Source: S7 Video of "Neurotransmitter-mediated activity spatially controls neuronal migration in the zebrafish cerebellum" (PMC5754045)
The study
The authors film tegmental hindbrain nuclei neurons (THNs), which arise at the upper rhombic lip, in living, sedated zebrafish embryos, and test whether neurotransmitters and membrane polarization affect their migration.

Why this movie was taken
It is part of a compound screen, here of the acetylcholine (ACh) system. Four panels, from separate embryos, left to right: control (1% DMSO); 500 µM hexamethonium (blocks nicotinic ACh receptors); 1 mg/ml ACh; AcheH (THNs overexpressing GFP-tagged, cell-surface-anchored human acetylcholinesterase, which inactivates ACh). In the first three, atoh1a:KalTA/4xUAS-GFP embryos have GFP-filled THNs; in the fourth only cells carrying the injected construct are labelled (displayed channel not stated, probably GFP-AcheH). Coloured dots mark individual tracked cells. Confocal imaging, embryos mounted laterally, started at about 27-34 hours post fertilization; stacks in 5 µm steps every 10 min for 4 h. Clock in h:min; scale bar 25 µm. Anatomy is not labelled in the frames.

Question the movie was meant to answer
Does changing ACh signalling alter how THNs move along the midbrain-hindbrain boundary, and if so, how?

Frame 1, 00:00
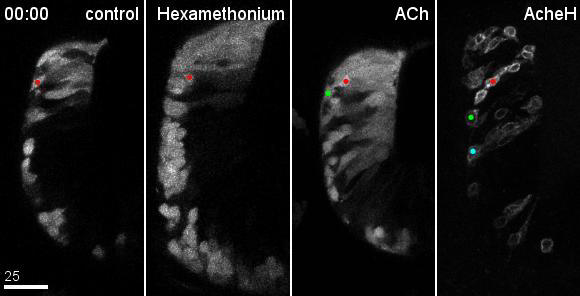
THNs are crossing the developing cerebellum and joining a migratory stream. In zebrafish they emerge from the upper rhombic lip, cross the cerebellum to the midbrain-hindbrain boundary (MHB), then follow it ventrally to form clusters (PMC6132429). Anatomy is unlabelled here, but the dense dorsal wedge of GFP-filled cells is probably the cerebellar territory between the rhombic lip, at its far dorsal corner, and the MHB; the thin file curving down is the stream along the MHB, and the ventral clusters the earlier-born THNs.

The experiment asks whether ACh tunes this journey. Nicotinic receptors are cation channels, so ACh should depolarize a THN that carries them; hexamethonium should prevent that, and surface AcheH should destroy ACh around the cell.

Migration is already under way in every embryo: cells occupy the dorsal source, the path and more ventral positions. Most tracked cells sit near where the dorsal wedge meets the stream; two AcheH cells are already on the boundary. In the ACh embryo, many slanted profiles reach from the MHB side to the smooth inner edge, so some may be neuroepithelial progenitors rather than departing THNs. AcheH cells appear as outlines, fitting a membrane-anchored enzyme, and are scattered because expression is mosaic. The differing stream densities may reflect stage or focal plane, so only movement can reveal a treatment effect.

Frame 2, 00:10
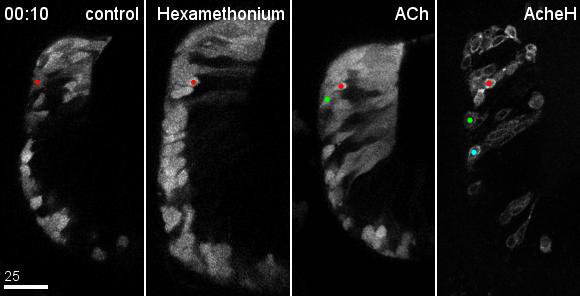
THNs in the dorsal territory are edging toward the MHB, but no treatment effect can be read from one interval, because the tissue itself moves. The dorsal edge shifts about 4 µm dorsally in the ACh and hexamethonium embryos, and nearly as far dorsally and away from the MHB in the control; the embryos are probably settling or have been refocused.

The ACh cells run against this shift: the deeper tracked cell moves about 4 µm toward the boundary and ventrally, and its neighbour, already at the boundary, about 4 µm ventrally along it. This fits the expected route, out to the MHB and then down it. The hexamethonium cell moves a similar distance ventrally and away from the boundary; the outward part matches the shift of the epithelium beside it, so only the ventral part can be its own. The control cell stays put while the dorsal tissue slides past. The uppermost AcheH cell advances about 2.5 µm toward the boundary, and the two already there barely move.

In the ACh embryo, the slanted profiles still span from the boundary to the smooth inner edge, as expected of neuroepithelial progenitors.

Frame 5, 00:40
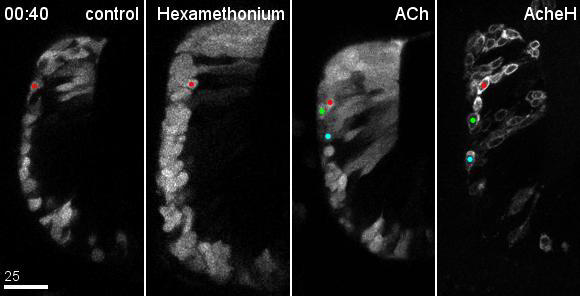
One ACh-treated THN has nearly completed the first leg of the route, out to the MHB, so added ACh does not prevent departure. The deeper tracked cell travels about 11 µm obliquely toward the boundary and ventrally, mostly before 00:30, and ends just inside its neighbour, which slides about 7 µm along the MHB. The dorsal edge moves less than 2 µm, and dorsally, so this is more than drift. Whether the deeper cell will turn to follow the boundary is not yet shown. A third cell, tracked from 00:20 and further along the boundary, gains only about 2 µm; whether that reflects its position or ACh is open.

The most ventral AcheH cell advances about 4-5 µm along the MHB and changes from tapered to compact, leaving a bright dorsal cap of membrane label. It has probably drawn in a trailing process. The control, hexamethonium and other AcheH tracked cells net about 3 µm or less.

The slanted ACh profiles still span the epithelium, supporting the progenitor reading. With so few cells at different stages of the route, speeds cannot yet be compared across treatments.

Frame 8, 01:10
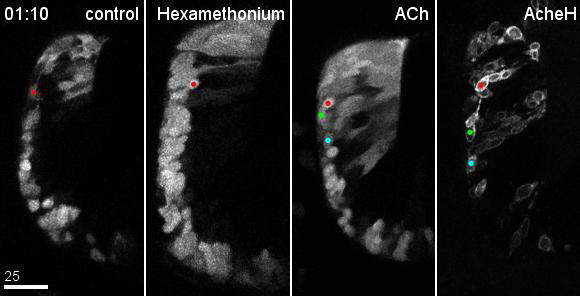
An AcheH THN on the MHB has entered a burst of ventral migration, so enzyme on the cell surface does not prevent movement along the boundary. It pauses, rounded, until 00:50, then lengthens along the path and advances about 8 µm by 01:10. The untracked cell dorsal to it follows, covering about 9-10 µm; the thin membrane strand stretching back toward the source is probably that follower's trailing process. This suggests leading-end extension followed by soma translocation. The most ventral AcheH cell gains only about 2.5 µm and becomes spindle-shaped again, so its earlier compaction was transient.

The ACh cells have slowed to about 1–2 µm each, and the one that travelled fastest has paused just inside the MHB without turning down it. The control cell starts ventrally only after 01:00, by about 3–4 µm, and the hexamethonium cell stays put. Pausing therefore occurs in every embryo, and whether ACh or hexamethonium prolongs it requires longer tracks.

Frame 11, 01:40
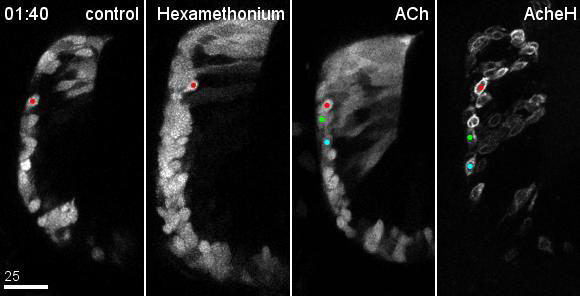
THNs in the control and AcheH embryos are moving along the MHB in short advances with pauses, while the hexamethonium cell remains stalled. The control THN gains about 5 µm ventrally, mostly before 01:30, then slows behind the next cell in the file. At 01:20 its soma lies between faint strands, one toward the dorsal group and one ahead, consistent with a bipolar cell pulling its soma forward. It also brightens, so it has probably moved into the focal plane as well.

In the AcheH embryo, the membrane strand disappears by 01:30 and the follower rounds up without advancing. This supports a retracted trailing process, although a leading process from the cell above is not excluded. The THN ahead gains about 3 µm. The most ventral one gains about 1.5 µm, but deeper and more ventral cells shift 1–1.5 µm the same way, so it may only be carried with the tissue.

The ACh-treated THNs creep only 1–2.5 µm each. Hexamethonium and ACh both now coincide with slow movement, but one hexamethonium cell and untracked differences in crowding or stage cannot establish a drug effect.

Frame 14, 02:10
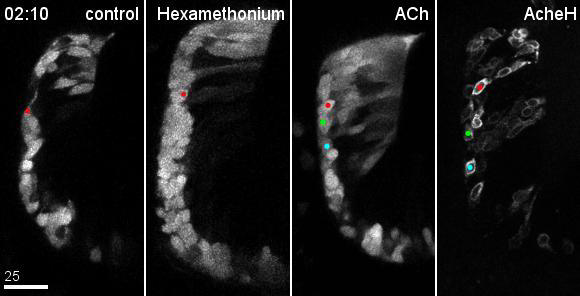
The hexamethonium THN has broken its stall, so nicotinic blockade does not abolish movement. It moves about 7 µm obliquely into the boundary stream between 01:40 and 01:50, then nearly stops among the packed cells: the same pattern of wait, jump and pause seen in other embryos.

The control THN advances about 6 µm ventrally, fastest just after 01:40 and slowing as it closes up behind the next cell in the file. Its soma is drawn out dorsally at 02:00, and a thin process now spans from it back toward the dorsal group. It is probably a trailing process drawn out as the soma advanced, supporting bipolar migration, although a leading process from a cell behind would look similar.

ACh-treated THNs remain slow: the deepest cell holds position and the two others gain only about 1.5–2.5 µm. The AcheH THNs also pause, and the middle tracked cell slips back about 3 µm after 02:00 while its neighbours' tissue barely moves. The bright follower has meanwhile come up against it. Slowness under ACh is persisting, but the AcheH pause shows that it is not specific.

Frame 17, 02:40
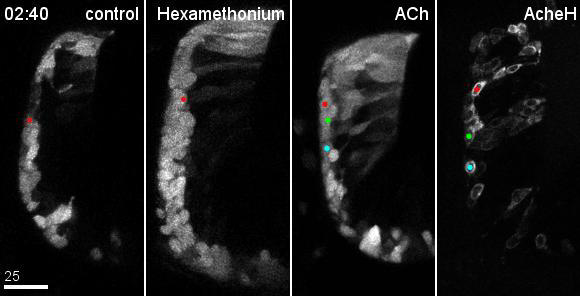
The control THN keeps migrating ventrally along the MHB in steps, advancing about 2 µm, holding still, then gaining about 3 µm after 02:30. Behind it, a cell of the dorsal group extends ventrally, and a faint, broad profile fills the gap where the thin process was. The process separates from the tracked cell before this profile appears, so it may have been the leading process of a follower, weakening my trailing-process reading. The elongated GFP-filled cells deep to the control stream largely disappear by 02:20; they have moved away, rounded up or left the focal plane.

The hexamethonium THN creeps about 3 µm ventrally within the packed stream, so it still progresses under nicotinic blockade.

The ACh-treated THNs gain almost nothing ventrally. The upper two shift by about 2–3 µm in opposite directions across the stream, but the uppermost track is missing at 02:30 and a similar cell lies just deeper afterwards, so its identity is insecure. They are probably jostling.

The AcheH THNs remain slow too: two gain about 2 µm and the most ventral stays put. The bright follower now overlaps the middle tracked cell. Stalling is still not unique to ACh.

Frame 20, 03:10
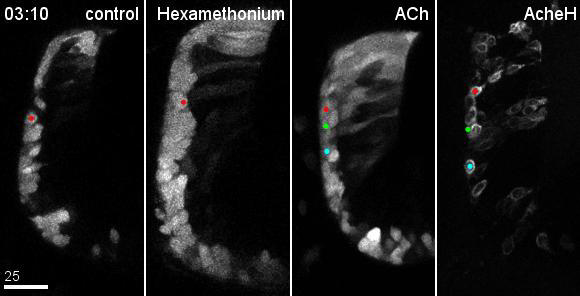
The control THN has stopped advancing, showing that untreated THNs also stall for half an hour; its dorsal slip of about 1 µm is no more than the shift of the tissue above it. Behind it, a small compact soma occupies the gap by 03:00, separate from the tapered dorsal group, and edges ventrally by 03:10. It may be a follower that pulled its soma into the path, or a cell that refocusing revealed. Ahead, gaps open between cells in the file, so THNs may separate as they move at different times.

The ACh-treated THNs resume creeping ventrally. The middle cell gains about 3–4 µm, mostly before 03:00, the uppermost about 3 µm after 02:50, and the lowest about 2 µm. The earlier jostling was a pause: ACh has not arrested them.

The hexamethonium THN gains only about 1.5 µm. In the AcheH embryo, the middle track shifts about 3–4 µm dorsally, mostly in one step at 03:00, while surrounding cells move under 1 µm, so drift does not explain it. The bright follower now lies beside it with its tip pointing ventrally. Either that cell is passing the tracked one, or the track has jumped between overlapping membranes. The lowest cell stays put.

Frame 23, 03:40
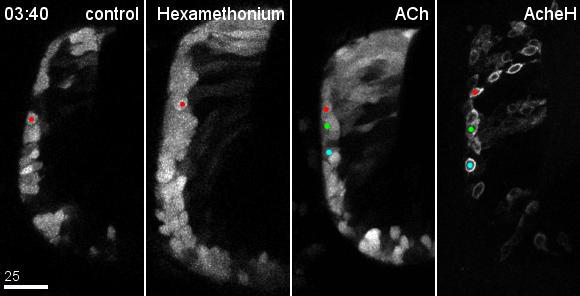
The tracked THNs are nearly paused in all four embryos, so this interval shows no slowing unique to altered ACh signalling. The control and lowest ACh cells move about 1 µm or less and the hexamethonium cell about 1.5 µm; the two upper ACh cells and the outer AcheH cells hold position.

The clearest advance is untracked: by 03:40 a bright, elongated AcheH THN lies just ventral to the middle tracked cell, where only a faint outline was before. It is probably the bright follower that had come alongside, having slipped past on the deeper side, although an identity swap or refocusing is not excluded. The middle track itself wavers and ends about 2 µm deeper.

In the control, the compact soma behind the tracked THN is gone by 03:30, while the tapered end of the dorsal group thickens into a blunt bulge. That cell may have left the focal plane or rejoined the group above. The bulge probably marks a soma moving into the tip.

In the ACh embryo, a slanted cell's thick part shifts about 3–5 µm from the MHB toward the epithelium's inner edge, its thin process still reaching there. This resembles interkinetic nuclear migration, which carries progenitor nuclei to the apical side before division (PMC4309187), supporting the progenitor reading.

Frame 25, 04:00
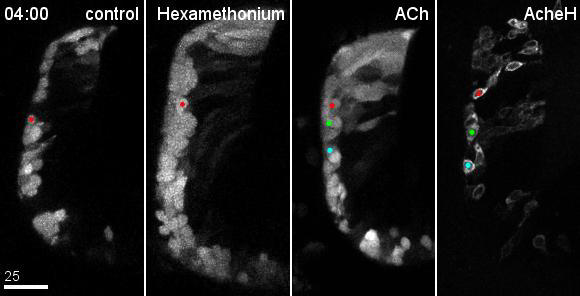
The movie ends with THNs still migrating one at a time, while most tracked cells pause. In the AcheH embryo, the untracked THN that appeared between the two lower tracked cells lengthens after 03:50 and its soma shifts about 4-5 µm ventrally, leaving a narrow dorsal end and reaching the lowest tracked cell. Near the source, another cell stretches toward the uppermost tracked one. Both fit extension followed by soma translocation, so surface AcheH does not prevent late advances.

The control and hexamethonium THNs hold position. The tail of the control's dorsal group resolves into separate somata, supporting a soma having filled the earlier bulge. A thin process about 10 µm long appears from the file into the epithelium; its sudden arrival may reflect focus.

The ACh-treated THNs gain no ventral ground: the uppermost shifts about 4 µm, mainly deeper, while the 1-1.5 µm dorsal slip of the others is no more than that of the epithelium beside them. ACh therefore permits movement, and the weak progress since its early burst cannot be assigned to ACh, because the AcheH THNs slowed as much and travelled least over the four hours. Neither hexamethonium nor AcheH accelerates THNs here; if anything their tracked cells cover less ground than the control. With few cells at different stages and one embryo per treatment, that remains suggestive.

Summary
THNs cross the dorsal cerebellar territory, reach the MHB and follow it ventrally as a single stream, probably by extending a process and then pulling the soma forward. Source and stream were present at 00:00 in every embryo. Thereafter THNs moved in unsynchronized jumps separated by pauses. Two ACh-treated THNs advanced early, by about 11 and 15 µm to 00:40, then slowed; by 04:00 both had netted about 16-17 µm, though one track is broken at 02:30. The control THN left later, advanced mainly between 01:00 and 02:40, and netted about 21 µm before stalling. The hexamethonium THN waited, jumped about 7 µm into the packed stream by 01:50, then crept, netting about 16 µm. The three AcheH THNs netted about 8-11 µm; an untracked neighbour probably overtook the middle one and translocated after 03:50. Meanwhile the dorsal edge rose by roughly 8-12 µm in the three GFP embryos, partly in the first 10 min, so these nets understate the distance gained from the source; the AcheH embryo showed little such shift. No treatment blocked migration or visibly diverted THNs from the MHB route.

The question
The movie answers it only partly. Altered ACh signalling neither blocks migration nor abolishes the route; any effect is on speed. The cells with reduced ACh signalling lag: against about 21 µm in the control, hexamethonium nets 16 µm, nearly half of it in one jump, and AcheH 8-11 µm, and allowing for tissue shift does not close the AcheH gap. ACh-treated cells net 16-17 µm after an early burst, so added ACh gives no clear overall acceleration. This points toward endogenous ACh supporting THN speed rather than direction. The study's tissue-corrected track movie agrees: its highlighted control and ACh cells travel far ventrally, the hexamethonium and AcheH ones little. The same group reports that transmitters affect THN speed rather than directionality and counts ACh as depolarizing (PMC6132429). Against this, from 00:40 on ACh cells net only 2-8 µm, like AcheH (4-7), and less than control (19) or hexamethonium (13). Different starting positions, one embryo per treatment and one to three tracks keep this suggestive, and membrane potential is not reported here.

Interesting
1. Neighbouring THNs jump and pause independently (control 01:00-03:10; AcheH 00:50-01:10). Alternating process extension and soma translocation is typical of migrating neurons, and in cerebellar granule cells soma steps go with calcium transients (PMC7490296). Each THN may have its own such trigger. The stepping is fairly certain, the trigger a guess. Test: image calcium and membrane together at intervals of seconds to a minute, then silence single cells.

2. GFP-filled profiles deep to the stream fade almost completely in both the ACh embryo (gradually, 00:00-03:00) and the control (mostly 02:00-02:20), while both streams become more continuous. It is therefore not an ACh effect. Progenitors may be converting into THNs or switching off the reporter, or the focal plane may have shifted. Confidence in a biological cause is low to moderate. Test: photoconvert single profiles and follow their daughters through full stacks.

3. The hexamethonium THN nearly stops on entering a dense stream, whereas gaps open around the control cells (03:10, 04:00), and an AcheH THN seems to pass a stalled one (02:10-03:40). Crowding might limit speed as much as ACh does, unless cells can slip past each other. Confidence is low, as density differs between embryos. Test: ablate cells ahead of a tracked THN, with and without hexamethonium, and measure its speed.

